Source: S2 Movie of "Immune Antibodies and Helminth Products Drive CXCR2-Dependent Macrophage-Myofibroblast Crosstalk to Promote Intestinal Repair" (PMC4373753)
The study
The authors infect mice with an intestinal helminth and use cultured mouse and human cells to ask whether antibodies, helminth products and chemokine signalling play a part in tissue repair, including how macrophages and myofibroblasts affect each other.

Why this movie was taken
It is an in vitro scratch wound test with human cells. Primary human gingival fibroblasts were turned into myofibroblasts with TGFβ1 for 48 h, and the monolayer was scratched with a 200 µl pipette tip. Conditioned medium from human monocyte-derived macrophages was then added. The macrophages were either unstimulated ("control") or had been cultured with Ascaris suum larvae plus immune serum from infected pigs ("A.s. IS"). A third condition is A.s. IS medium plus SB265610 (1 µM), a CXCR2 receptor antagonist. Images are greyscale phase contrast (10x objective), with no fluorescent marker. The nine frames are stills, not continuous filming: apparently three conditions, each at T = 0, 30 and 48 h. Read each frame's label, as the order in between is not confirmed. No scale is given.

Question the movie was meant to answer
How does the scratched area change over 48 h in each medium, and do the three conditions differ?

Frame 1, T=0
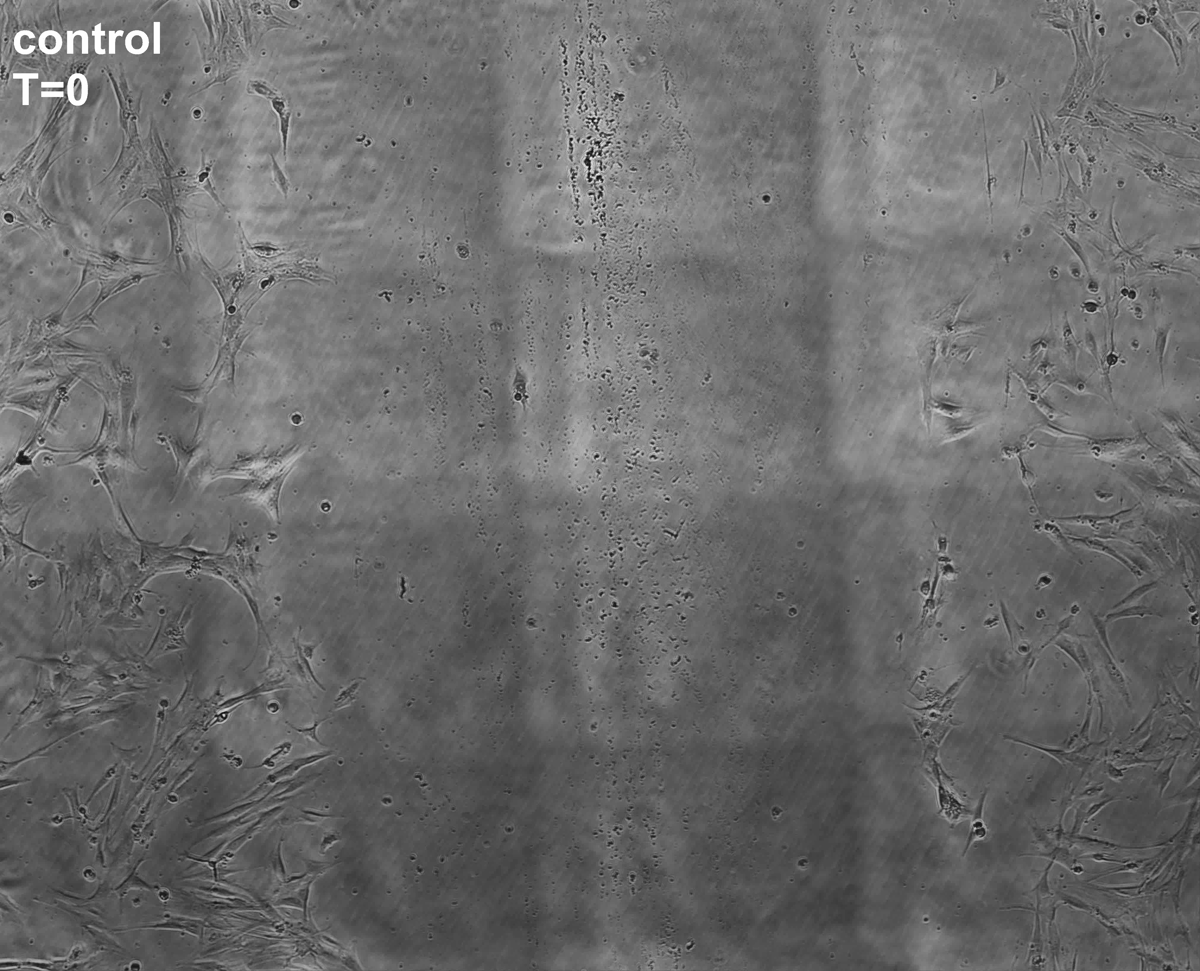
Human gingival fibroblasts, driven toward a myofibroblast state by TGFβ1, have just lost the middle of their layer to a pipette tip. In other work, TGFβ1 raised α-smooth muscle actin and actin stress fibres in these same cells by 48 h (PMC8176099), changes that suit cells to gripping and pulling on matrix. Phase contrast cannot confirm that state here. Fibroblasts generally invade a gap as individuals, extending lamellipodia and crawling, rather than advancing as a sealed sheet as epithelia do, and division can add cells over two days.

The experiment asks whether factors secreted by macrophages change this repair. This well received medium from unstimulated macrophages, so it sets the baseline for medium from macrophages exposed to larvae and immune serum. SB265610 will test whether any effect needs CXCR2, a receptor for chemokines such as CXCL8.

At T=0 the wound is open and almost cell-free, crossed by a track of fragments probably left by sheared cells, with one isolated, compact cell left inside that may or may not be healthy. The flanking cells are spindle-shaped or branched and loosely packed, leaving ragged margins with a few stranded stragglers and clumps. Scattered round cells are probably detached or injured. Some edge cells already point into the gap, but a single still cannot show migration.

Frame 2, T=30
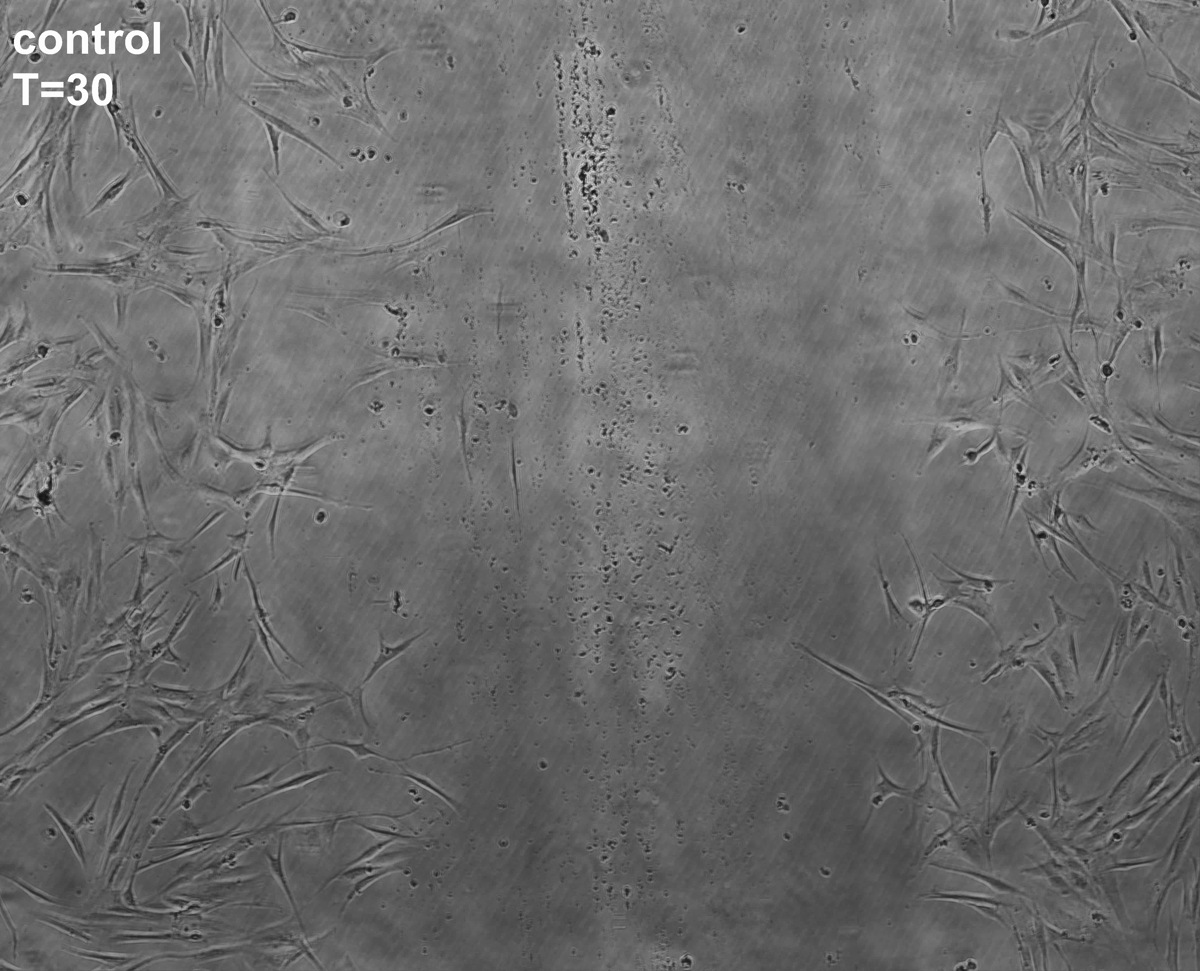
The fibroblasts have begun to repopulate the wound from both sides in control medium, but after 30 h they have not bridged it: the distance between opposing leading tips has fallen by only about a quarter. The same track of fragments shows that this is the same field, so the margins can be compared directly. Individual spindle-shaped and branched cells now extend beyond the old edges, more clearly on one flank, while the other has advanced only in places, led by a cell with a long process pointing inward. Open spaces remain between and behind these leaders, which fits loose, individual crawling better than a sheet moving together.

Migration probably accounts for most of the advance, with elongation of edge cells extending their reach; division may contribute but cannot be separated out from two stills. Where the isolated cell sat, small dark fragments now lie, with two slender cells close by. One of these may be that cell after respreading, but it may equally have died or detached, leaving both slender cells as arrivals. The persistent central gap leaves room for the other medium to speed closure.

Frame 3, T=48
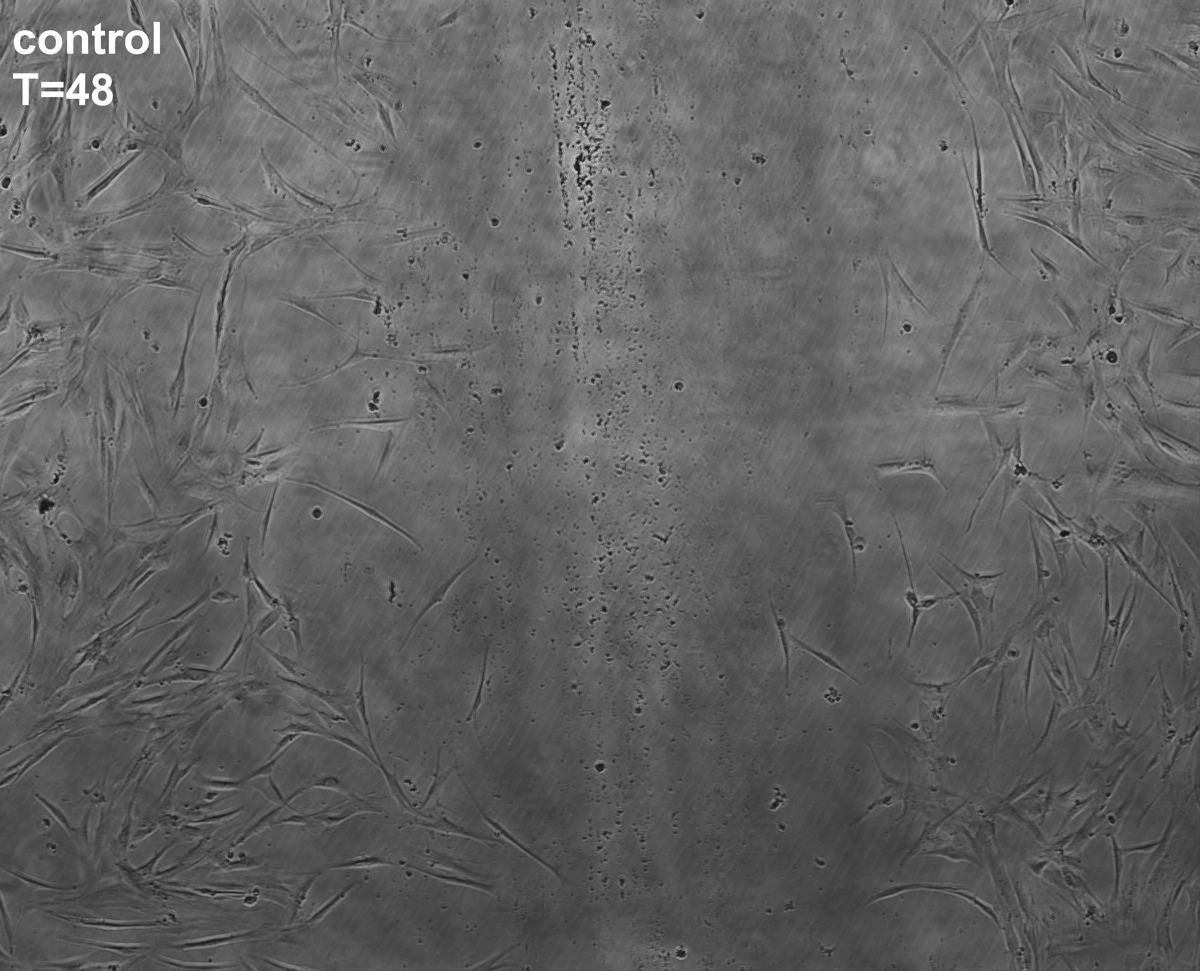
Under control medium, the fibroblasts keep advancing at about the earlier hourly pace between 30 and 48 h, but that pace is slow and the wound stays open, with nearly two-thirds of the starting distance between opposing leading tips remaining. Most of the gain is in the lower half, where spindle cells from one flank now approach the debris track and two slender cells lie ahead of the opposite margin, where the cell with the long inward process had been.

The upper half gains little, and in places the front gives ground. One long protrusion into the gap no longer reaches as far, and the two slender cells beside the isolated cell's old position have left it, perhaps becoming the spindles now lying deeper along that flank. Such turnover suggests that cells crawl, turn and retract individually with weak directional persistence. Strong myofibroblast adhesions could slow them, or this medium may supply little motility signal, but neither is tested here. Without an obvious rise in cell density behind the front, division has not visibly filled the gap. This sets the baseline: partial, uneven repopulation without closure.

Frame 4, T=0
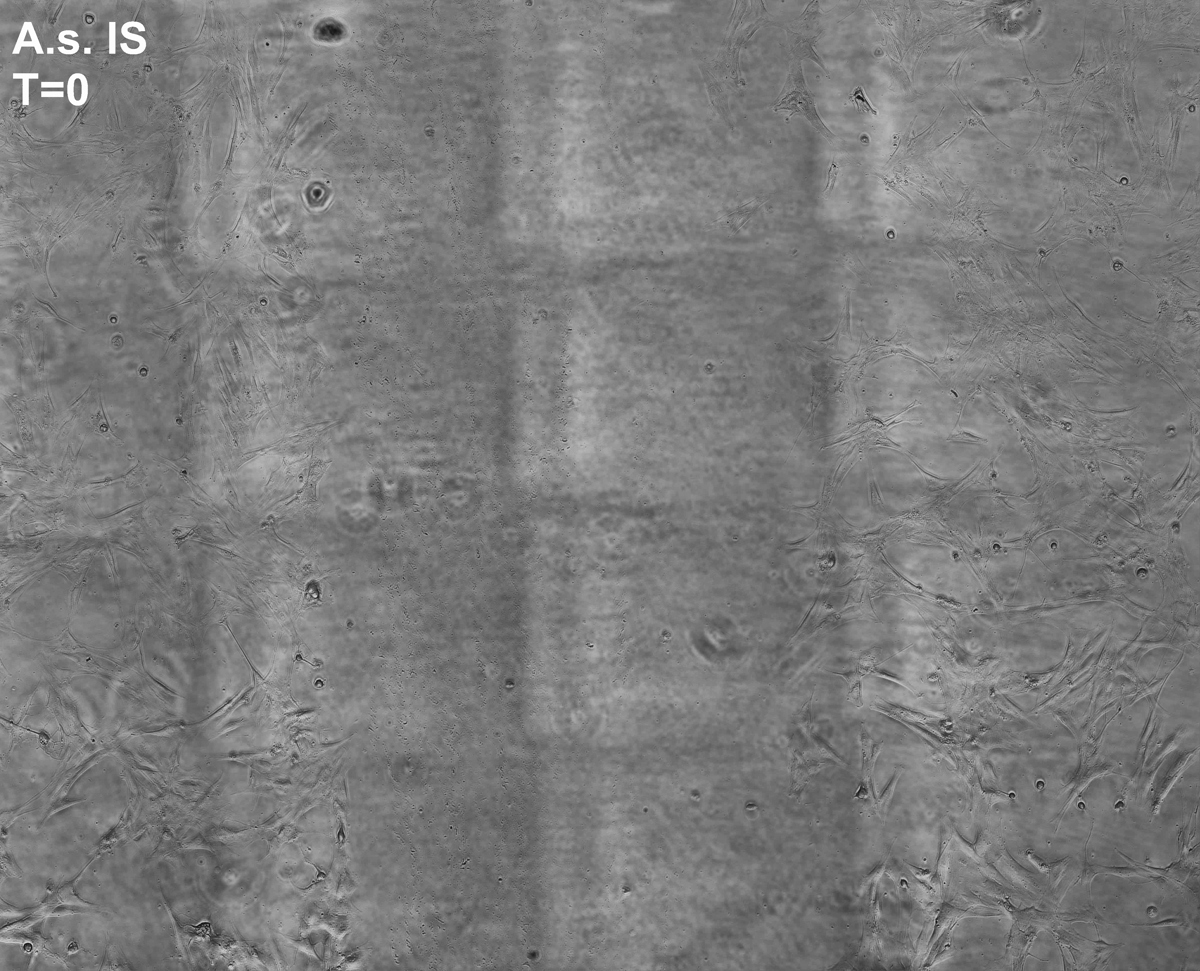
This is a second wound in a separate well, so the change from the last frame is not healing running backwards. Its fibroblasts have just been scratched and have barely met the new medium, from macrophages cultured with *Ascaris* larvae and immune serum. In mouse macrophages, larvae of another helminth plus immune serum raised transcripts for CXCL2 and CXCL3, chemokines that act on CXCR2, although that rise did not depend on activating Fc receptors as arginase-1 did (PMC3828184). The human macrophages may respond similarly, but nothing in this still reports what they secreted.

The layer has lost a central strip, about a quarter narrower than the control wound at T=0, which looks essentially free of attached cells and carries far less debris. Spindle-shaped and branched fibroblasts border it in ragged, loosely connected margins, and a few thin, spread cells reach inward from one flank. These are probably cells the tip missed, not early migrants. Uneven shading lowers contrast, so very flat cells may be missed. The starting point is again an open gap, but the narrower strip means later advance should be judged as distance from these margins, not only as closure.

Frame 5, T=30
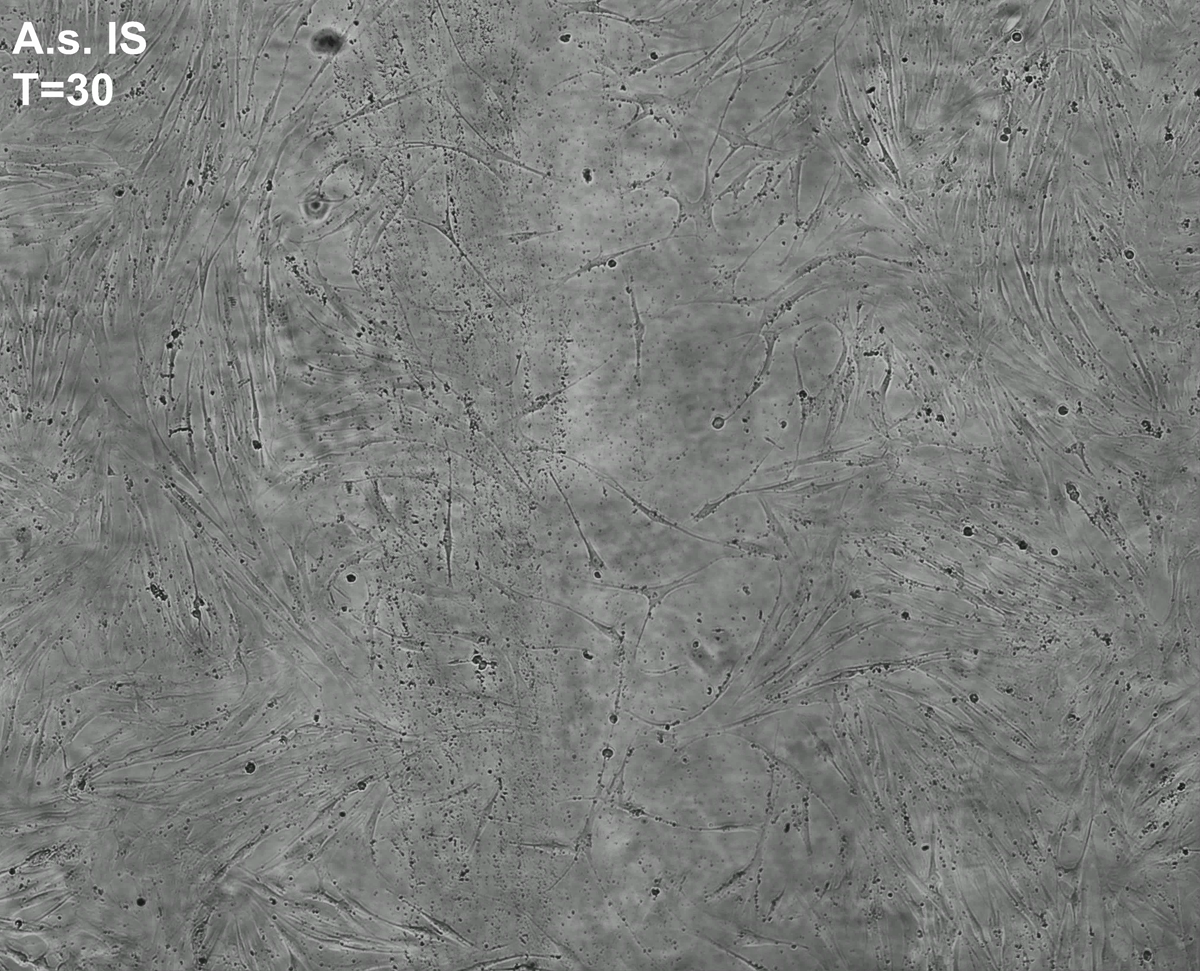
In medium from the larva- and immune-serum-exposed macrophages, the fibroblasts have invaded from both flanks and nearly spanned the wound by 30 h, well beyond the control cells at this time. The narrower starting strip cannot explain this alone, because these leaders have together crossed about three times the distance the control fronts gained. Fixed marks and the fine debris line match those at T=0, so the comparison holds. Streams of spindle cells now occupy ground that was bare beyond the old margins, while long, thin or branched cells lead into the middle and in places reach those from the other side. The centre remains sparsely filled, so this is scattered bridging, not a restored layer.

Cells look denser and more aligned behind the fronts too, which suggests division or better survival alongside migration, although the T=0 shading probably hid some flat cells. Macrophage-secreted chemokines could be promoting motility, but CXCR2 dependence awaits the inhibitor. Abundant new granules lie on and between cells; they may be cell fragments, or material from the medium, and do not by themselves show death.

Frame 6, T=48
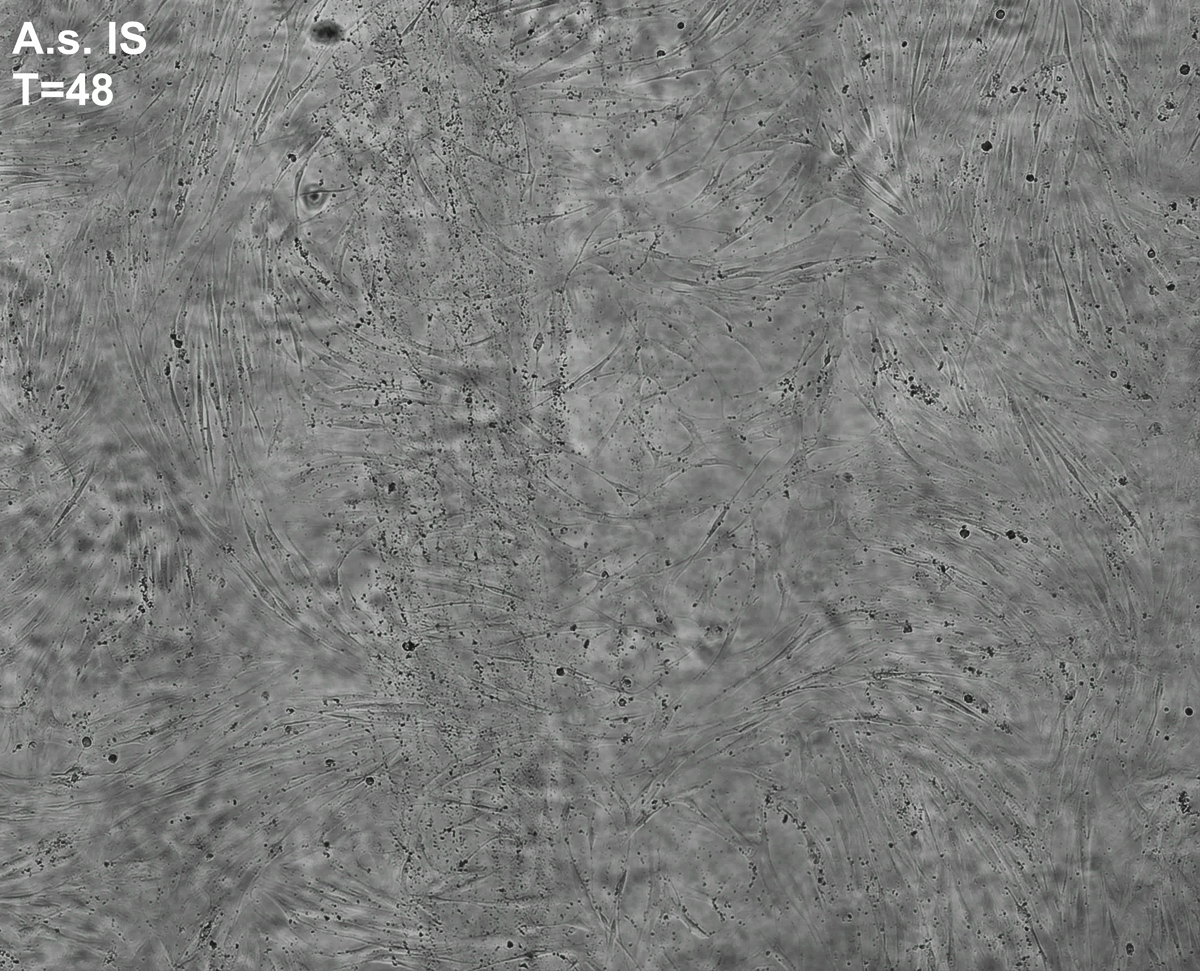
The fibroblasts in medium from larva- and immune-serum-exposed macrophages have turned scattered bridging into near-complete closure by 48 h, while the control wound stayed open. Overlapping spindle cells now cross the debris-lined centre, many lying along the direction of invasion and joining streams from both flanks. Thin, branched cells still leave small open patches, mainly just beyond the debris line in the upper half, so cover is restored but not yet even.

Separate spindle cells now lie on ground that was bare, which points to crawling as the main route. The unmoved debris line confirms the field but cannot by itself exclude pulling, since debris stuck to a rigid dish would stay put either way. The early leaders cannot be followed individually, but followers probably used the space and contacts they made, aligning with neighbours. The flanks remain well populated despite supplying the gap, which suggests division or better survival adds to migration. Soluble macrophage factors are a plausible cause, but one well per medium is limited evidence, and CXCR2's role remains untested until the inhibitor.

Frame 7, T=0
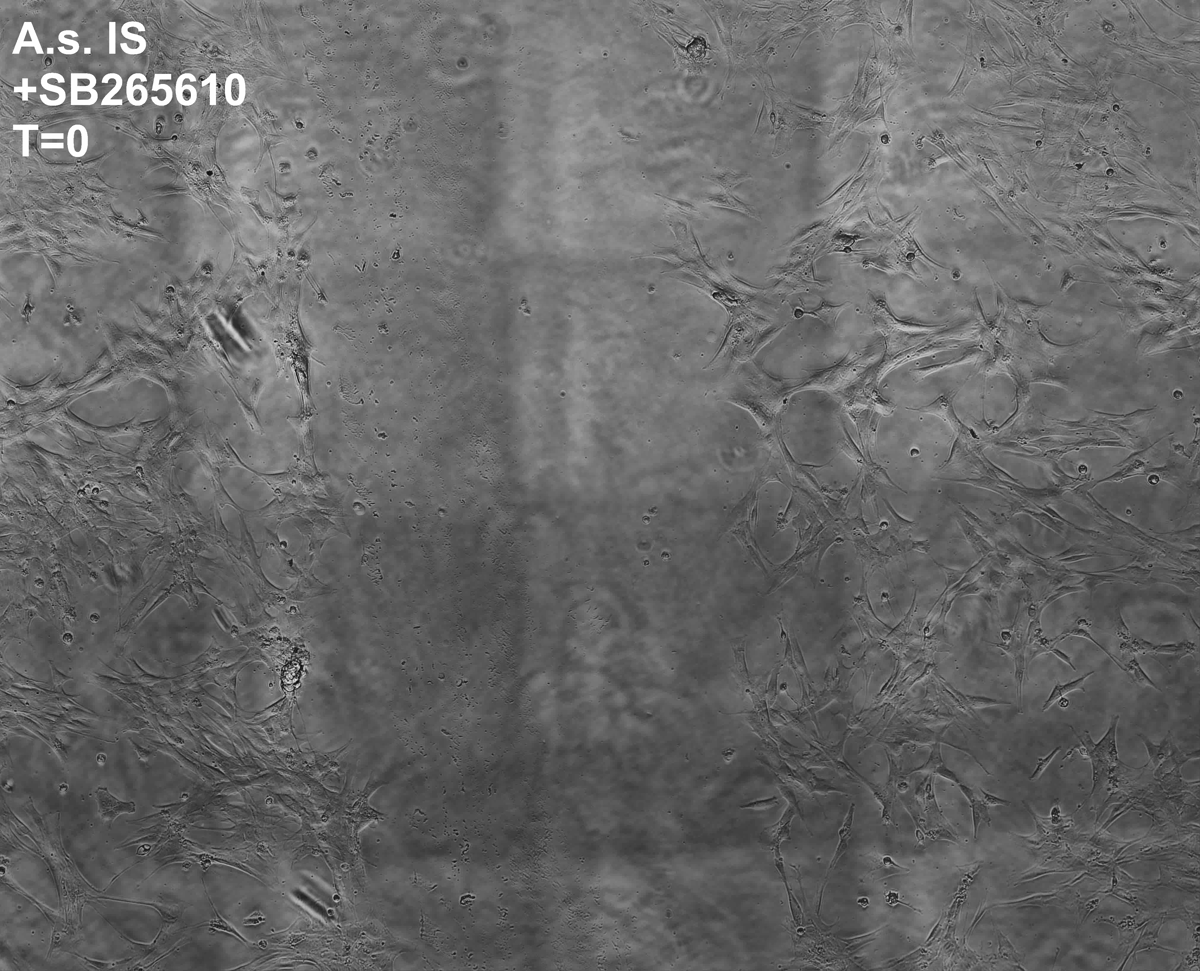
This is a third fresh wound, now testing whether the fibroblasts need CXCR2 to respond to medium from larva- and immune-serum-exposed macrophages. CXCR2 is a Gi-coupled receptor; in endothelial cells, CXCL8 acting through CXCR1 and CXCR2 drives PI3K, Rac1 and actin rearrangement during migration (PMC4748698). If SB265610 was added with the finished medium, it should leave the macrophage products in place and block only the fibroblasts' response to those that signal through CXCR2, leaving growth factors and other ligands free to act.

The scratch has left a strip with small fragments but no obvious spread cells, the narrowest of the three starting gaps at about three-fifths of the control's. On one flank, the margin is fairly sharp, with granular clumps along it that are probably cells crushed or peeled back by the tip. The other flank is a ragged network of branched and spindle cells with open holes, so it begins loosely packed. No drug effect can be read yet. Slower closure would implicate CXCR2, all the more because the cells have less ground to cover, but without control medium plus inhibitor, a general effect on motility or health would remain possible.

